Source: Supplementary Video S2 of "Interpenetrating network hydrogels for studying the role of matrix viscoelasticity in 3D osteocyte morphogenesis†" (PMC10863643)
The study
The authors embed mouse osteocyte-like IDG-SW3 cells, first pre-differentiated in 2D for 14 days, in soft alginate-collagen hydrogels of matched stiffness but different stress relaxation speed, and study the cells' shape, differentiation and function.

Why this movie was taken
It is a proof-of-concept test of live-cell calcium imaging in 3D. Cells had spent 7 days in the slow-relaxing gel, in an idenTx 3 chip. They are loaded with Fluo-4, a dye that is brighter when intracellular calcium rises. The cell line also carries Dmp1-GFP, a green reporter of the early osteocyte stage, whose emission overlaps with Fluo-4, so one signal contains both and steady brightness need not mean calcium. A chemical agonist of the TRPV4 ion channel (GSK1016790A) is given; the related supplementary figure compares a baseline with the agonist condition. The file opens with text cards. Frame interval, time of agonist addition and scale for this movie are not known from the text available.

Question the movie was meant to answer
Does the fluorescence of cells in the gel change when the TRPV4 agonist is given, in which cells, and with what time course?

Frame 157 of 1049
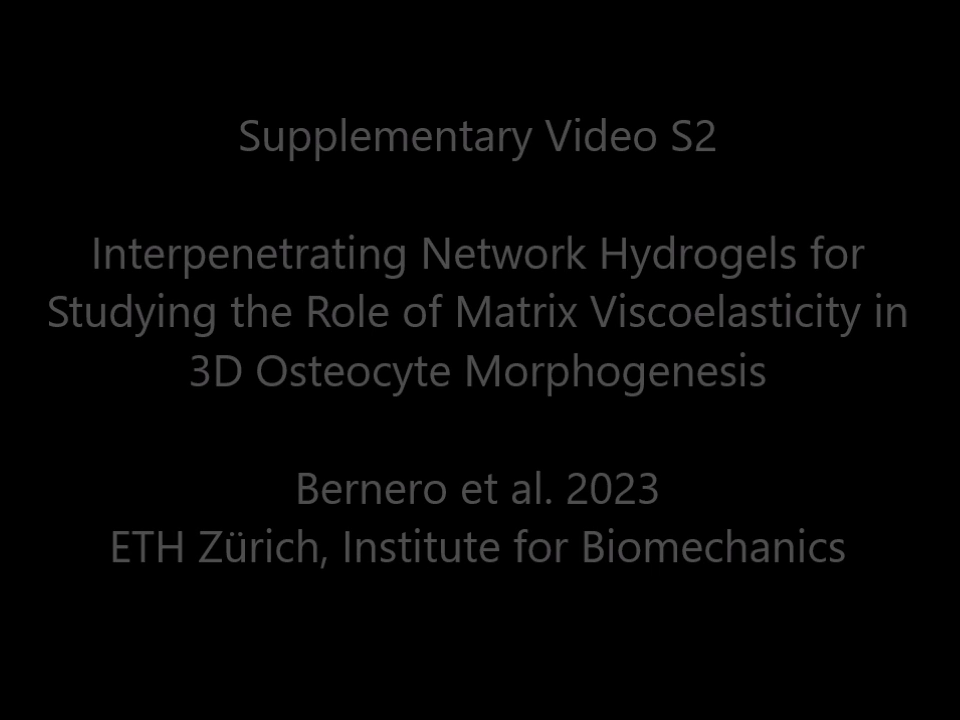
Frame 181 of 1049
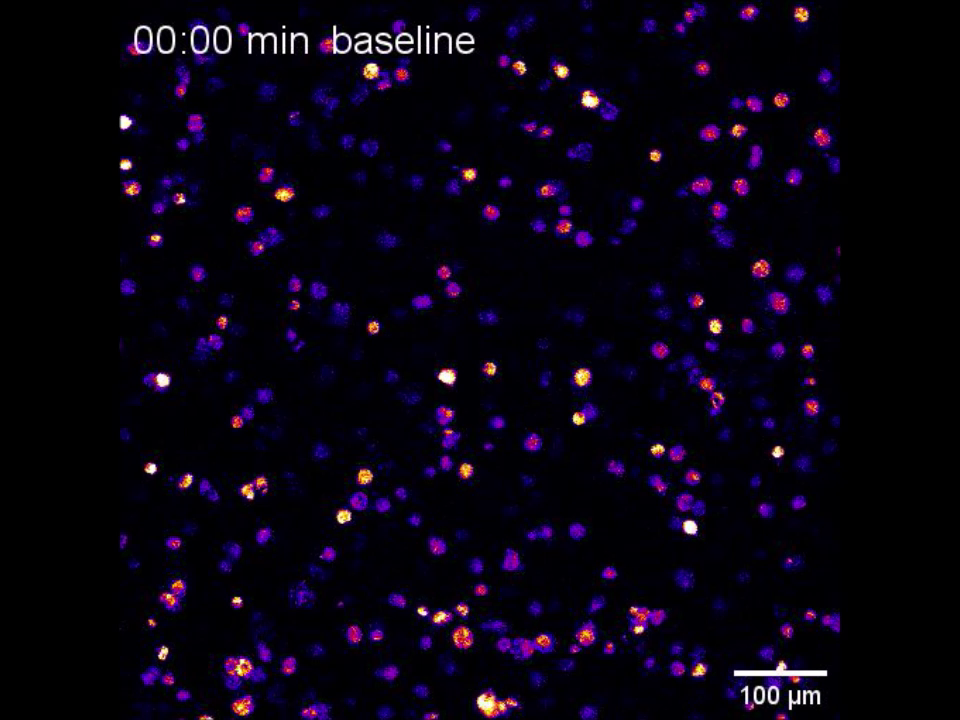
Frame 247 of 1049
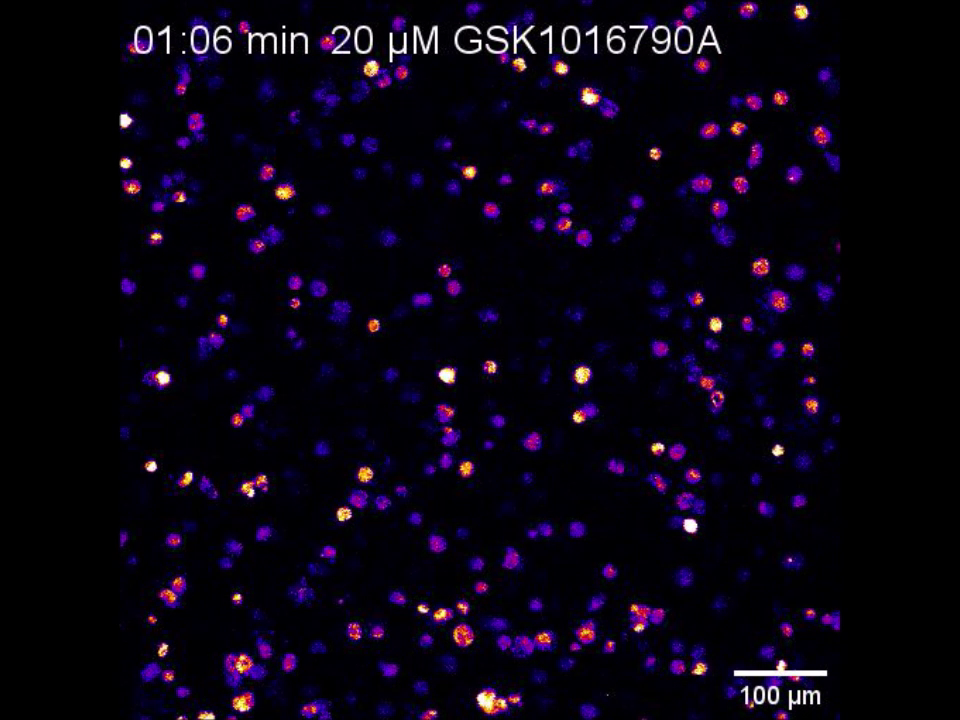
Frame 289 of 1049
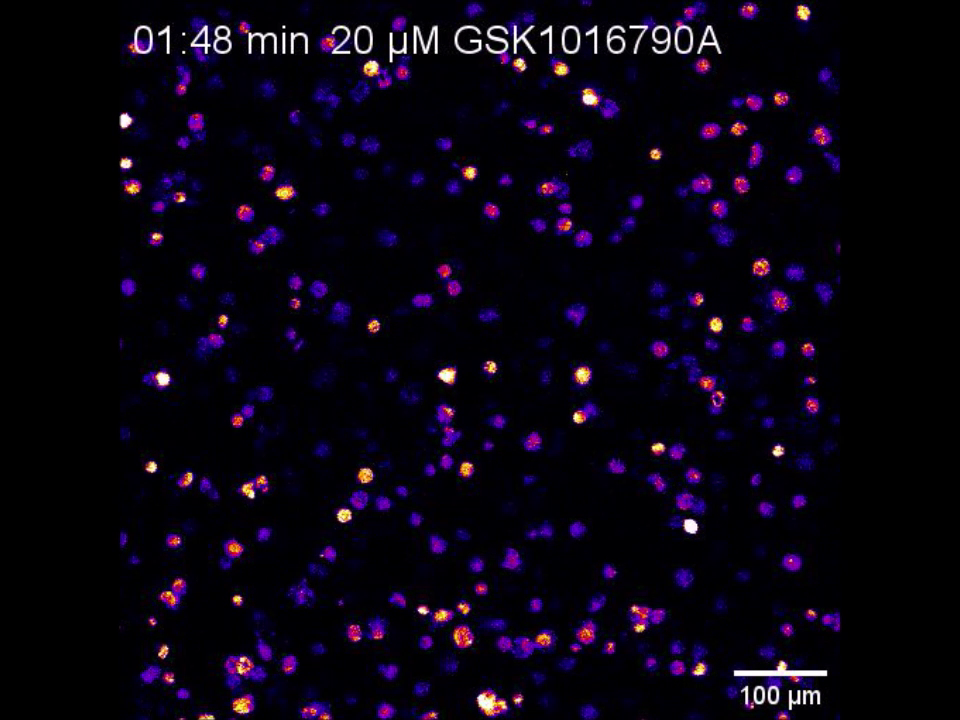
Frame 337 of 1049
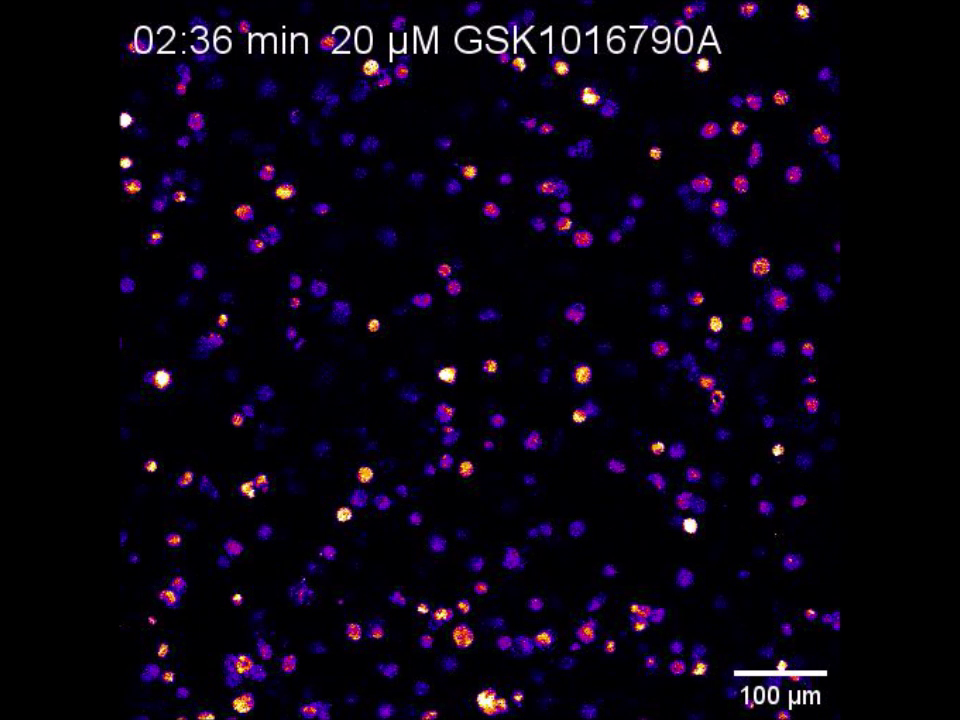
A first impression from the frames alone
The response front crosses the gel faster than bulk diffusion, but about as fast as the dilute leading edge of a very concentrated dose. The earlier notes record onsets from about 01:15 to 02:18-02:24, ordered over roughly 700 µm. Raising the whole field near the applied dose by diffusion would take many minutes, so 'diffusing drug' is not enough as it stands. The dose, however, is 20 µM, and about 10 nM opens TRPV4 in other cells. My estimate assumes free diffusion of about 400 µm²/s and a sharp source. The 10 nM contour would then lie about 0.4 mm into the gel at 15 s and about 0.9 mm in at 80 s, close to the observed advance but somewhat slower. The cells may therefore act as threshold detectors of a thin leading edge. Any excess speed could come from fluid pushed through the gel at addition or from a relayed signal such as ATP.

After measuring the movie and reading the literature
Drug responses appear in order across gel
After a drug was added from one side, 12 of 250 gel-embedded bone cells lit up roughly in order of distance from one edge of the picture; spreading of a very strong dose may be enough to explain the pace, but pressure that also moved the gel cannot be ruled out.

The order is there, in a small sample. Of 250 cells, 12 rose abruptly after the agonist and none did so in baseline. Their onsets, 81 to 180 s, follow distance from the bottom edge of the picture: rank correlation -0.89, permutation p 0.0025 with the axis left free. Dropping any one cell keeps it between -0.85 and -0.92; loose criteria that also pass noise lower it to -0.59. The same method finds no order among 124 risers in the 2D flow movie.

It is not a sharp front. At one depth onsets spread over 60 s, and two responders 35 µm apart differ by 30 s. A constant 9 µm/s and a square-root law fit equally well, and with 12 cells the right law would be recognised only about one time in seven. The first reader's main check cannot decide here.

The cause is untested. There is no tracer, vehicle, blocker or second dose. The Methods say that 20 µM was injected on one side with a pressure gradient kept across the gel, so drug arriving by depth is expected. Because 10 nM is near maximal in transfected HeLa cells, a thin leading edge could trigger cells. With free diffusion at 400 µm²/s from the field edge, that contour precedes all 12 onsets by 13-76 s, so no excess speed is needed. But this depends on favourable assumptions: at 200 µm²/s, 5 of 12 fire too early, and at 300 with the source 100 µm outside the picture, 4 of 12 do.

Flow is therefore a real rival. The whole field shifts 2.3 µm in the direction of the response order at 63-69 s, uniformly; the recoil is larger near the bottom, so the gel deformed. The authors had to digest alginate to perfuse such gels, which argues against fast flow through this one, though not against a leak.

One result went against a simple calcium reading. Among other cells, slow brightening (34) and slow dimming (89) both run bottom to top, as a moving focus or deformation would produce. The eight strong transients are hard to explain that way; the four weak ones are less secure.

A cell-to-cell relay has little support: 2 of 38 cells near a responder also respond, and responders are not clustered.

The paper plots staggered onsets for selected cells and concedes unknown porosity, but not the order by position. The practical lesson is that latencies here include delivery time.

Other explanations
1. Pressure-driven flow or a leak as main carrier (about 0.3). For: pressure gradient applied; gel moved the same way and recoiled more near the bottom; a straight line fits equally well; slower diffusion would need help. Against: the authors needed alginate lyase to perfuse such gels and this gel was untreated; a comparable collagen chip aims at up to about 1 µm/s, against 9 µm/s here.
2. Mechanical or focus front from the deforming gel (about 0.2 for the weak responders and slow changes; about 0.08 for the 8 strong transients). For: dimmers and brighteners follow the same order, which calcium alone would not predict, and bottom cells changed most at the jump. Against: the uniform jump precedes the first onset by at least 12 s; strong transients rise 0.9-2.6 fold in single cells while neighbours do not. S3 shows that flow can evoke brief spikes.
3. Chemical relay such as ATP (about 0.05). Against: only 2 of 38 cells within 60 µm of a responder also respond, these two being each other's neighbours, 30 s apart; responders are not clustered (mean nearest distance 133 vs 121 µm at random, p=0.72). For: silent cells could still release ATP; no blocker was used.
4. Chance: permutation p 0.0025, one movie.

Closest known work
Nearest: PMC10863643 (source, opened): same data, one-sided delivery and transport limit stated, staggered onsets plotted; left as new are the order by depth, its scatter, and the gel deformation.
PMC3038856 (opened): same agonist, EC50 3.3 nM, uniform dosing of 2D HeLa cells; no front.
PMC7617951 (opened): diffusion plus pressure-driven flow across a 1.3 mm collagen gel; chemokine, no calcium.
PMC6351496 (opened): same agonist, 31 nM EC50 for channel aggregation; no gel.
PMC10178441 (opened): same agonist and calcium imaging in chondrocytes; no depth order seen in the passages read.
Searches in checks found nothing closer; they match titles and abstracts only.

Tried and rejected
Square-root vs constant speed: not separable, and underpowered. A simple 6-SD onset rule: contaminated by the caption change and gel movement. Band-averaged dimming gave no order, but cell by cell dimmers are ordered; this counts against a purely calcium reading of slow changes. Tile displacement looked rigid; per-cell tracking shows a graded recoil. Sustained brighteners as independent support: not accepted, since dimmers show the same order. S3 as spatial control: too few responders.

